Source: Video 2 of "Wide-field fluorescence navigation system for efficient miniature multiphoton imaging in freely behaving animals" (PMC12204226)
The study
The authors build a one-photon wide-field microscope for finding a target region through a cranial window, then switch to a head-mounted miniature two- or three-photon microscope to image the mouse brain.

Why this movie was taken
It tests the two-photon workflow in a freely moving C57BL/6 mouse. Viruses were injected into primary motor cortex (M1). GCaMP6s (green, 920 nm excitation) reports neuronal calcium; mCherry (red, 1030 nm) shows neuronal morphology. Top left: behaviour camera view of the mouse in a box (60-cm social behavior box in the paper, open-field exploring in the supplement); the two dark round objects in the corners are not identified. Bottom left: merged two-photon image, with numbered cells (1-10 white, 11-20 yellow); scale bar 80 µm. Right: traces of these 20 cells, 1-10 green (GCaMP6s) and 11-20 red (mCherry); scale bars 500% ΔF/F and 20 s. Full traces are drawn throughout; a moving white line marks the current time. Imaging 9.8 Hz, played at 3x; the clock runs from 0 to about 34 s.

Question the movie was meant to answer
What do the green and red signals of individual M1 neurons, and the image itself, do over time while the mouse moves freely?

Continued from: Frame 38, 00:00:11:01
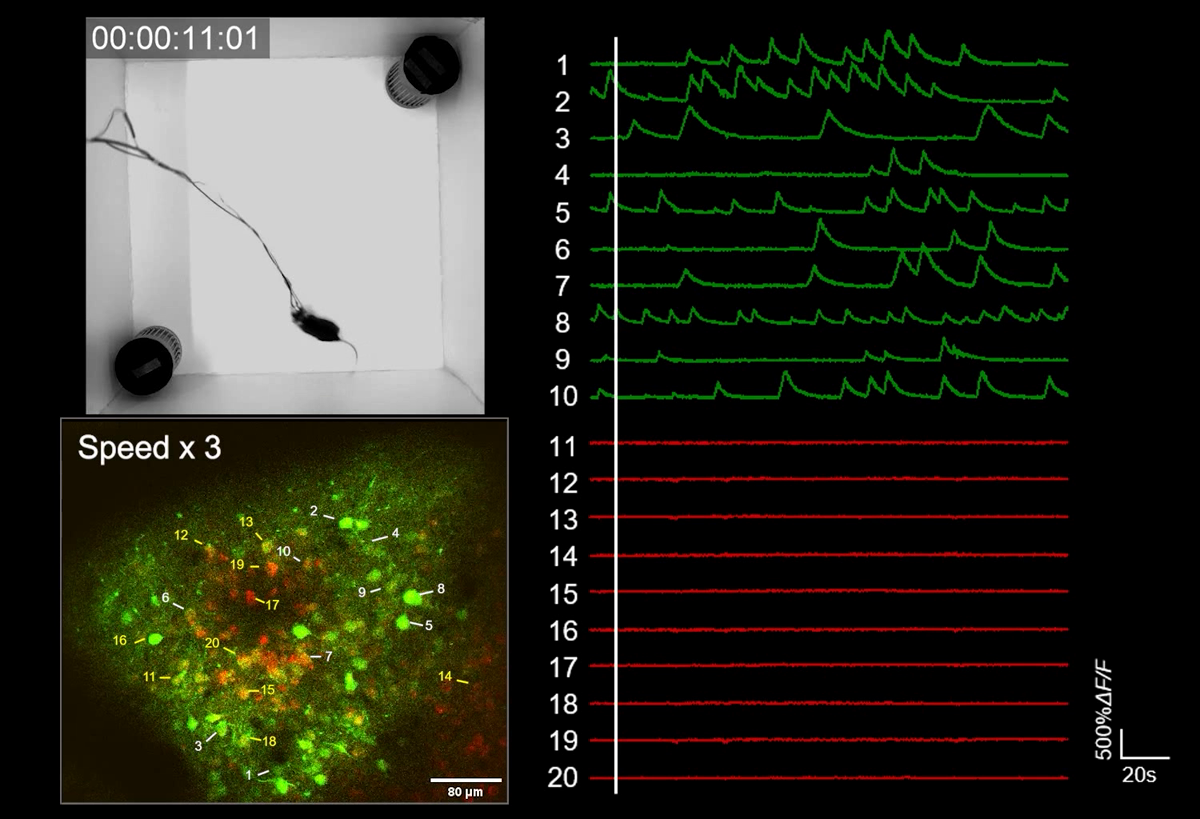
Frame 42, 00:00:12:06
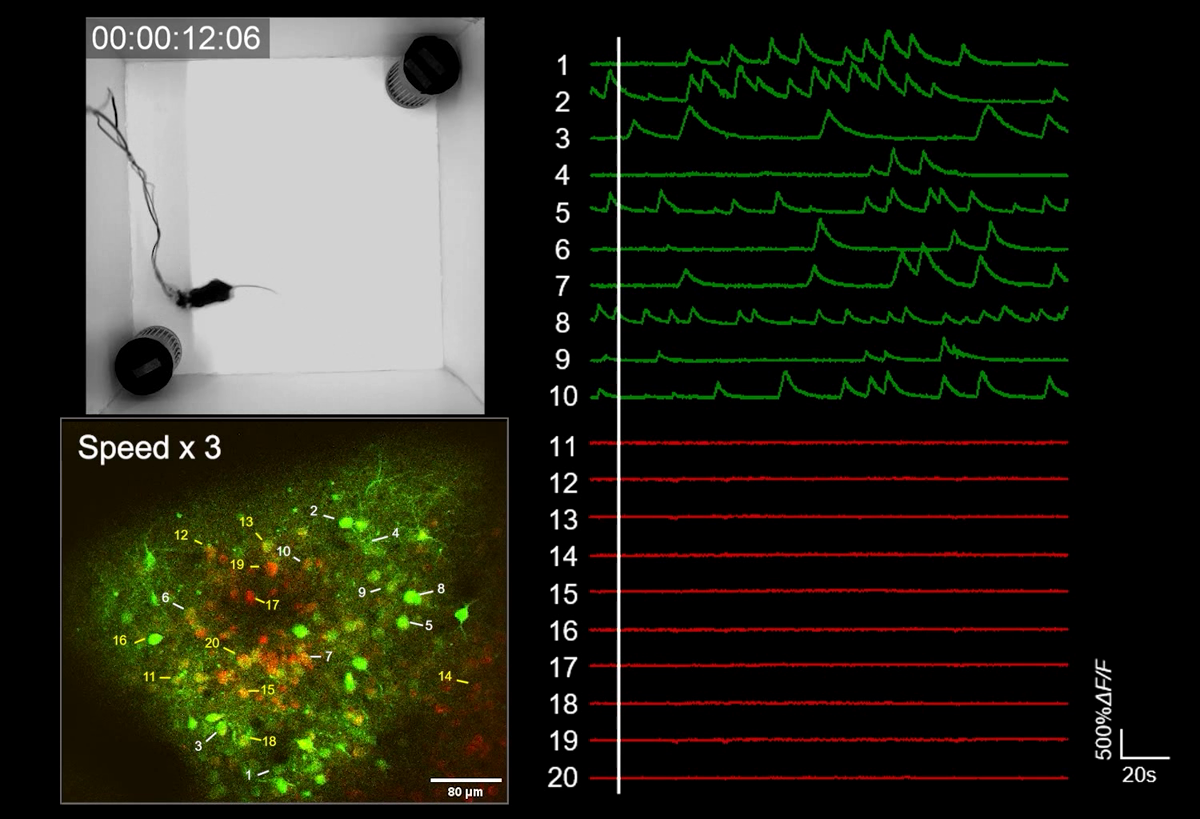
A fresh set of M1 neurons takes up calcium as the mouse crosses back from the open floor toward the corner object. The animal walks diagonally, then turns head first toward the side wall and ends close to the object but still short of the wall, so steering, stepping or approach to the object could all contribute.

The unnumbered neuron beyond cells 5 and 8 brightens abruptly mid-walk and stays lit, its soma and short processes showing together. It was last bright as the mouse slowed along the wall, so the same cell has become active again. A soma between cells 12 and 16 also re-emerges, distinct by the end; it is the one that was active early on, now firing without the fan of branches seen before the turn.

Beyond cells 2 and 4, long branches fill in progressively, and a soma with fine processes appears beside them. Cell 2's trace is still falling, so these branches more likely belong to its neighbour or to this other neuron. mCherry cells stay fixed through the turn, which argues against sideways motion, though a slight focus change could affect thin branches.

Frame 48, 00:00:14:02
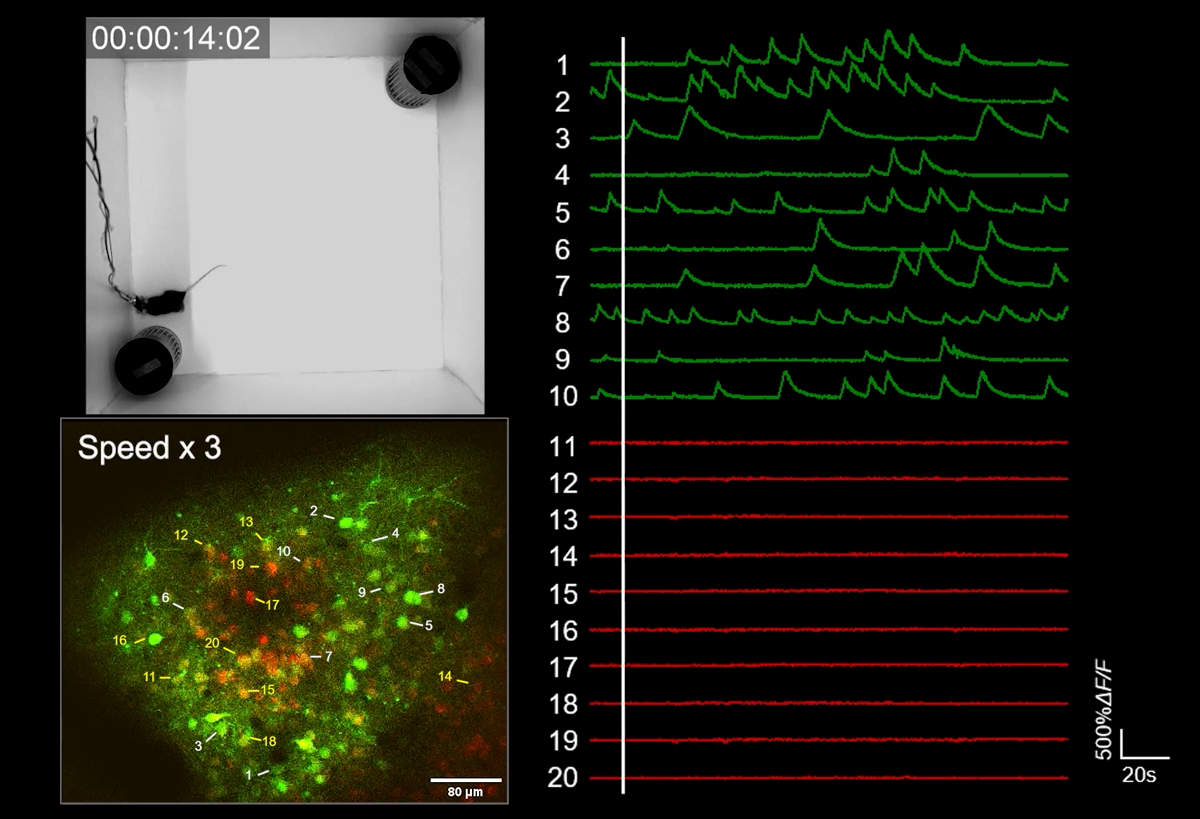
Some M1 neurons clear calcium while others reach their peak, as the mouse stops crossing the floor and investigates the corner object. Its body slows and barely advances while its head swings from the wall side onto the object, stays there briefly, then withdraws toward the wall. Sniffing and whisking probably accompany this, but neither can be resolved.

The neuron beyond cells 5 and 8 loses its short processes and its soma dims. The soma with fine processes beyond cell 4 and a soma beside cell 1 dim too, and the branches above cell 2 thin out. These declines fit bursts ending as walking stops, though a pause in firing for any other reason would look the same.

The upper soma between cells 12 and 16 instead climbs to its peak about a second in, with a long side process. A branched process beyond cell 4 builds up toward the tissue edge while the nearby soma fades. The soma just above cell 3 brightens early and then holds, but cell 3 itself is steady and its trace flat, so this is its neighbour.

mCherry cells hold position through the head swings, and these opposite changes argue against a uniform focus shift.

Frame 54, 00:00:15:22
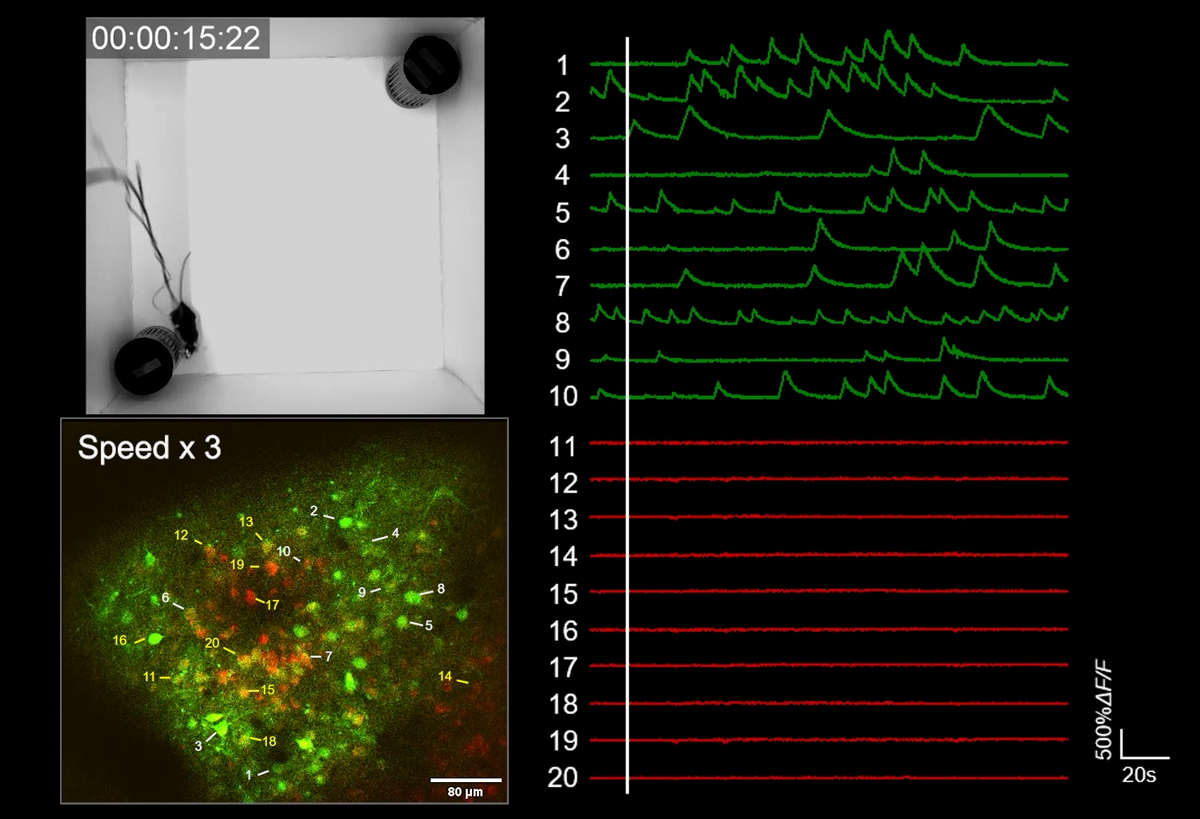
Cell 3 begins its first calcium transient as the mouse pivots around the corner object. The animal stays close to the object, moving its nose from the wall side onto it. It then swings its body around and ends with its head past the object's far side, an exploratory manoeuvre that probably combines postural steps with touch and smell.

Signal grows in cell 3's soma during the body swing, as its trace starts to turn upward. The bright neuron just above it holds steady, so the two overlapping cells fire separately.

Cell 2's neighbour dims and the branches above the pair thin out as calcium is cleared, while the curved neurite beyond cell 4 re-emerges. The soma near its base stays dim, which again suggests that the neurite belongs to a different neuron. Cell 8 also dims between its small transients, and a fine process at the tissue edge near cell 16 brightens.

mCherry cells stay put despite the body turn and swinging tether, so sideways motion is small, though slight focus changes could still affect the fine branches.

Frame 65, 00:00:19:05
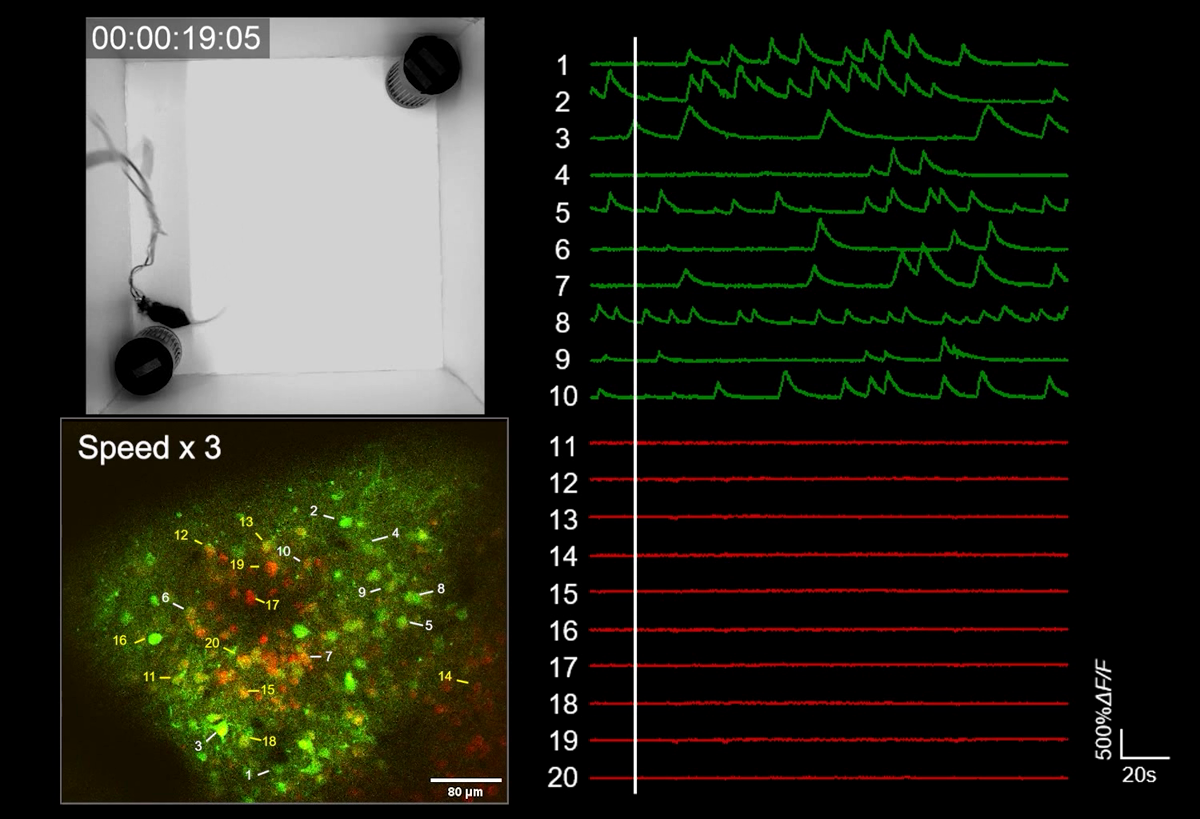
Cell 3's first calcium transient reaches its small peak near 18 s, while activity in the surrounding M1 neurons changes hands as the mouse reverses around the corner object. The animal edges farther past it, draws its head back onto it, then swings round quickly and stretches toward the wall with its tail trailing onto open floor. Cell 3's soma stays bright after its trace turns over, since GCaMP6s releases calcium slowly, so brightness now need not mean continued firing. A small soma on the tissue edge below cell 3 fires a brief transient of its own, rising and largely fading within the interval.

The neuron beyond cells 5 and 8, the upper soma between cells 12 and 16, and the curved neurite beyond cell 4 all dim, probably as calcium is cleared.

Right after the fast turn, three widely spaced neurons brighten almost together: the soma above cell 7, one beyond cell 4 and one beside cell 1. The traces of cells 1, 4 and 7 stay flat, so all three are probably unnumbered. Shared drive to M1 could explain the match, but so could chance. A straight branch above cell 2 emerges just before them, while cell 2's trace stays low, so it probably belongs to another neuron.

mCherry somata hold position through the reversal, arguing against sideways brain motion, but thin branches remain sensitive to slight focus shifts.

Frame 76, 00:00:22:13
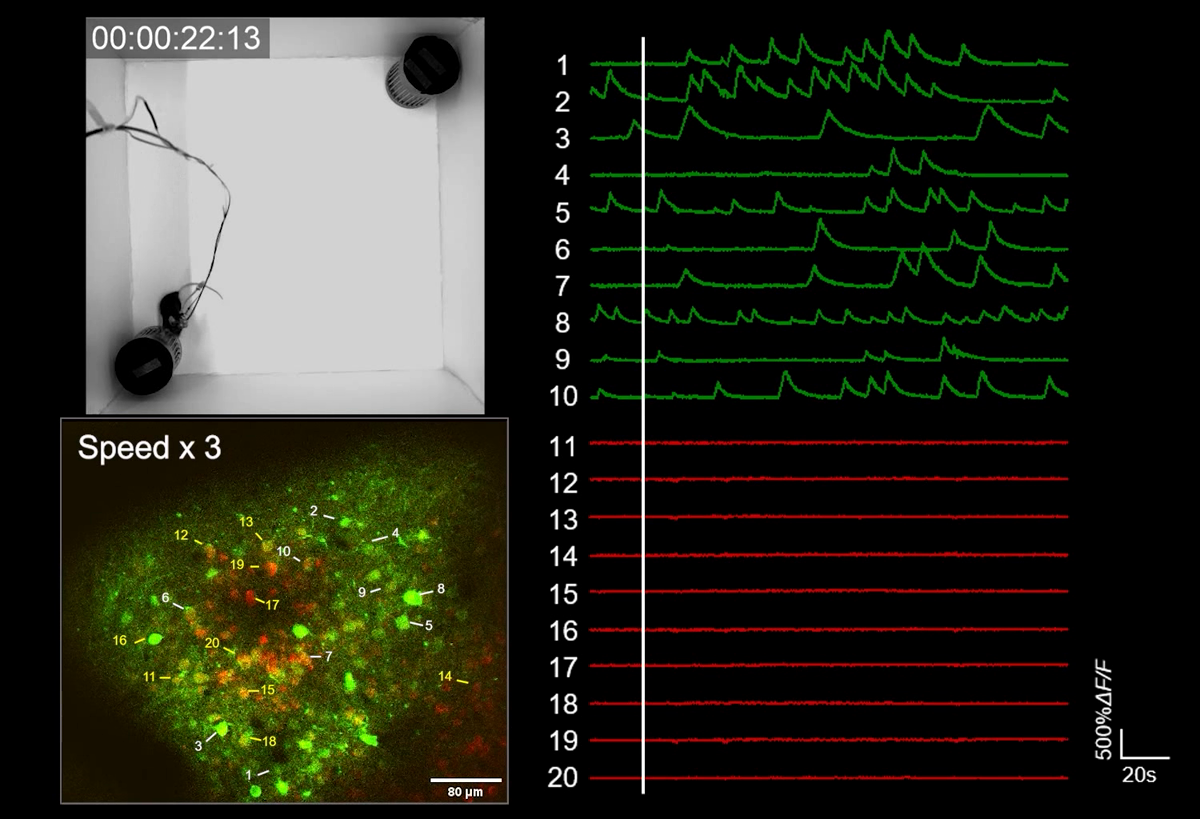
A burst in several unnumbered M1 neurons runs its course, and then cell 8 fires another small transient, while the mouse investigates the corner object. The animal lowers its head from the wall onto the object, tucks its body up behind it, then swings round so that its head reaches the floor side. The soma beyond cell 4 brightens strongly at first and lights thin processes running up and outward from it, which then fade while the soma is only beginning to dim. The soma above cell 7 and one beside cell 1 are bright too. Later a short, thick process appears between cell 4 and that soma, with no clear parent.

Cell 8 brightens about a second before the last pivot, as its trace turns up, so body rotation did not trigger the event, although movement preparation or contact with the object could be involved. Cell 5 shows a brief, weaker rise at the end.

An unnumbered soma beyond cell 18, one below cell 1 and one beside cell 12 also light up late. Cell 1's own trace is flat, so these are probably separate neurons. Around cell 3, signal falls as its trace declines, consistent with calcium clearance.

mCherry somata hold position through the pivot, so lateral brain motion is an unlikely cause of these opposite changes.

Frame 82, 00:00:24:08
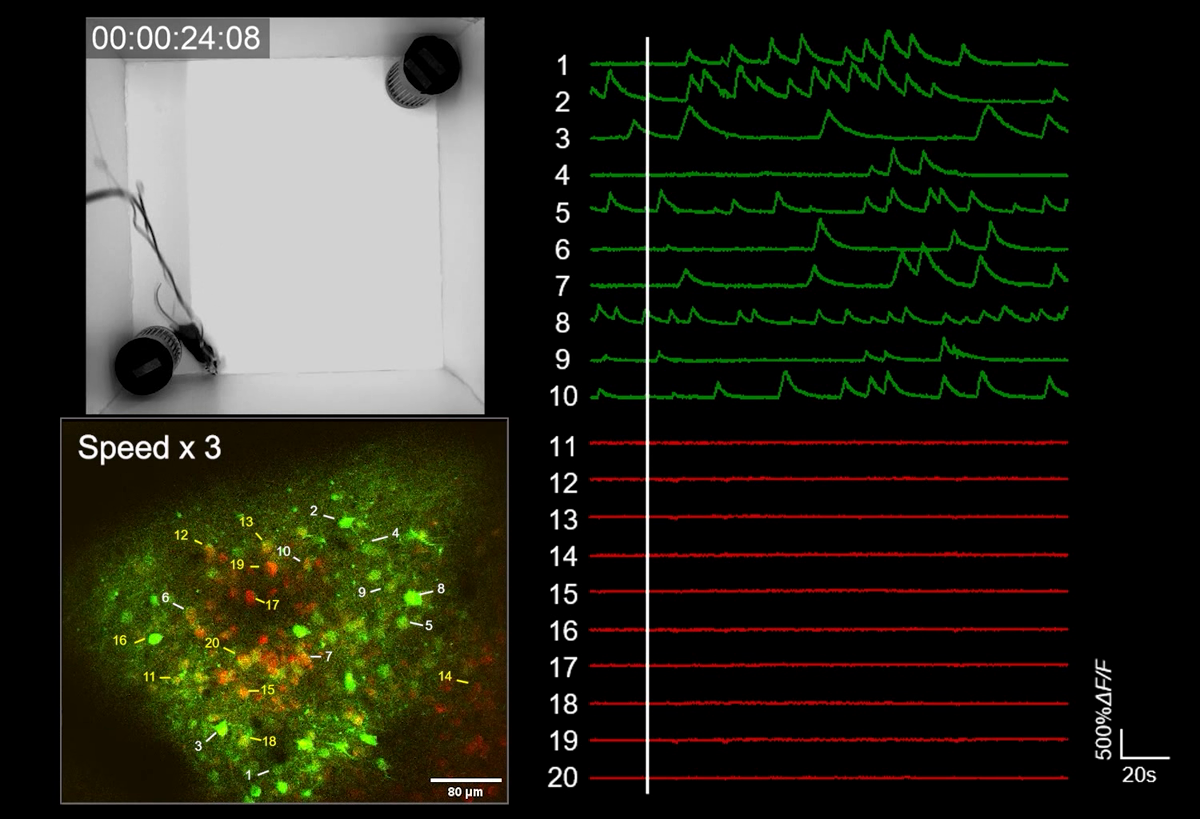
Cell 8's small calcium transient reaches its peak and M1 activity passes to cells nearby as the mouse rounds the corner object. The animal brings its head to the floor side, keeps it close to the object for about a second, then extends toward the adjoining wall. Cell 8's soma stays bright as its trace tops out, while cell 5 next to it dims from its brief rise as calcium is cleared. This contrast again points to separate firing in the two cells.

Cell 2's soma brightens abruptly near the end, matching a small step in its trace, while its close neighbour does not change, so cell 2 itself fired briefly. Beyond cell 4, a soma with a process leading away from it fills in right beside the soma that was active a few seconds earlier, which keeps dimming. Cell 4's trace stays flat, so these are two adjacent unnumbered neurons. A star-shaped neuron near the bright soma beyond cell 18 also brightens and extends several fine processes, as expected if calcium rises in its dendrites too.

mCherry somata hold position through the stretch, though a slight focus change could still reveal thin processes.

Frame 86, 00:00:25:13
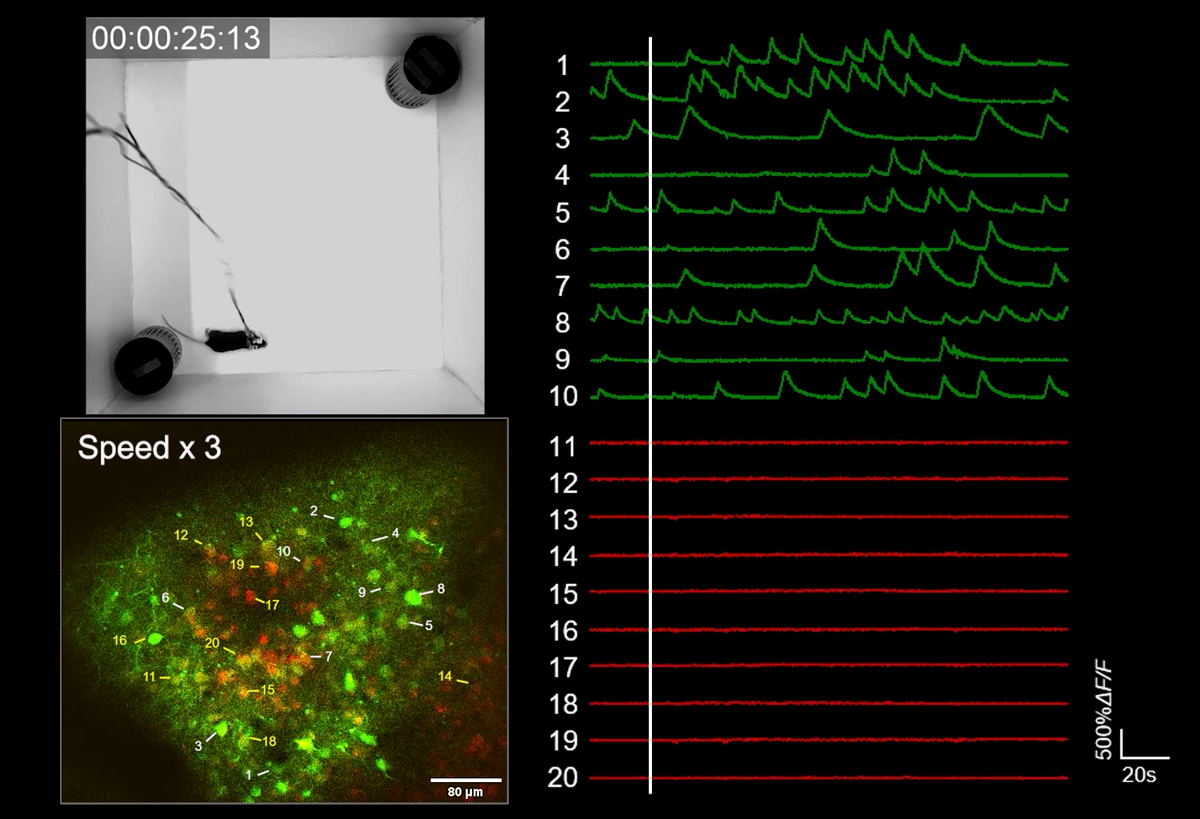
Fine dendrites between cells 12 and 16 load with calcium as the mouse leaves the corner object. The animal swings its head quickly off the adjoining wall, straightens its body alongside that wall, then moves forward more slowly. The branches build up mainly around and after the swing and are clear by the end: thin processes running past cell 16's marker and one toward the tissue edge. They follow different paths from the fan seen before the earlier corner turn, and the upper soma stays dim, so this is probably another neuron rather than one group firing again. Successive bouts in this patch therefore do not add up to a movement role for one cell.

A soma beside the bright one above cell 7 brightens strongly, while cell 7's trace stays flat, so this is probably another unnumbered cell. A small soma at the tissue edge beyond cell 18 is also near its peak. The branched neuron beyond cell 4 peaks and only begins to ease, and the soma below cell 1 dims, consistent with calcium clearance. Cell 8 stays bright just past its peak, and cell 5 remains dim.

mCherry somata hold position through the rapid head swing, although a slight focus shift could still affect the edge branches.

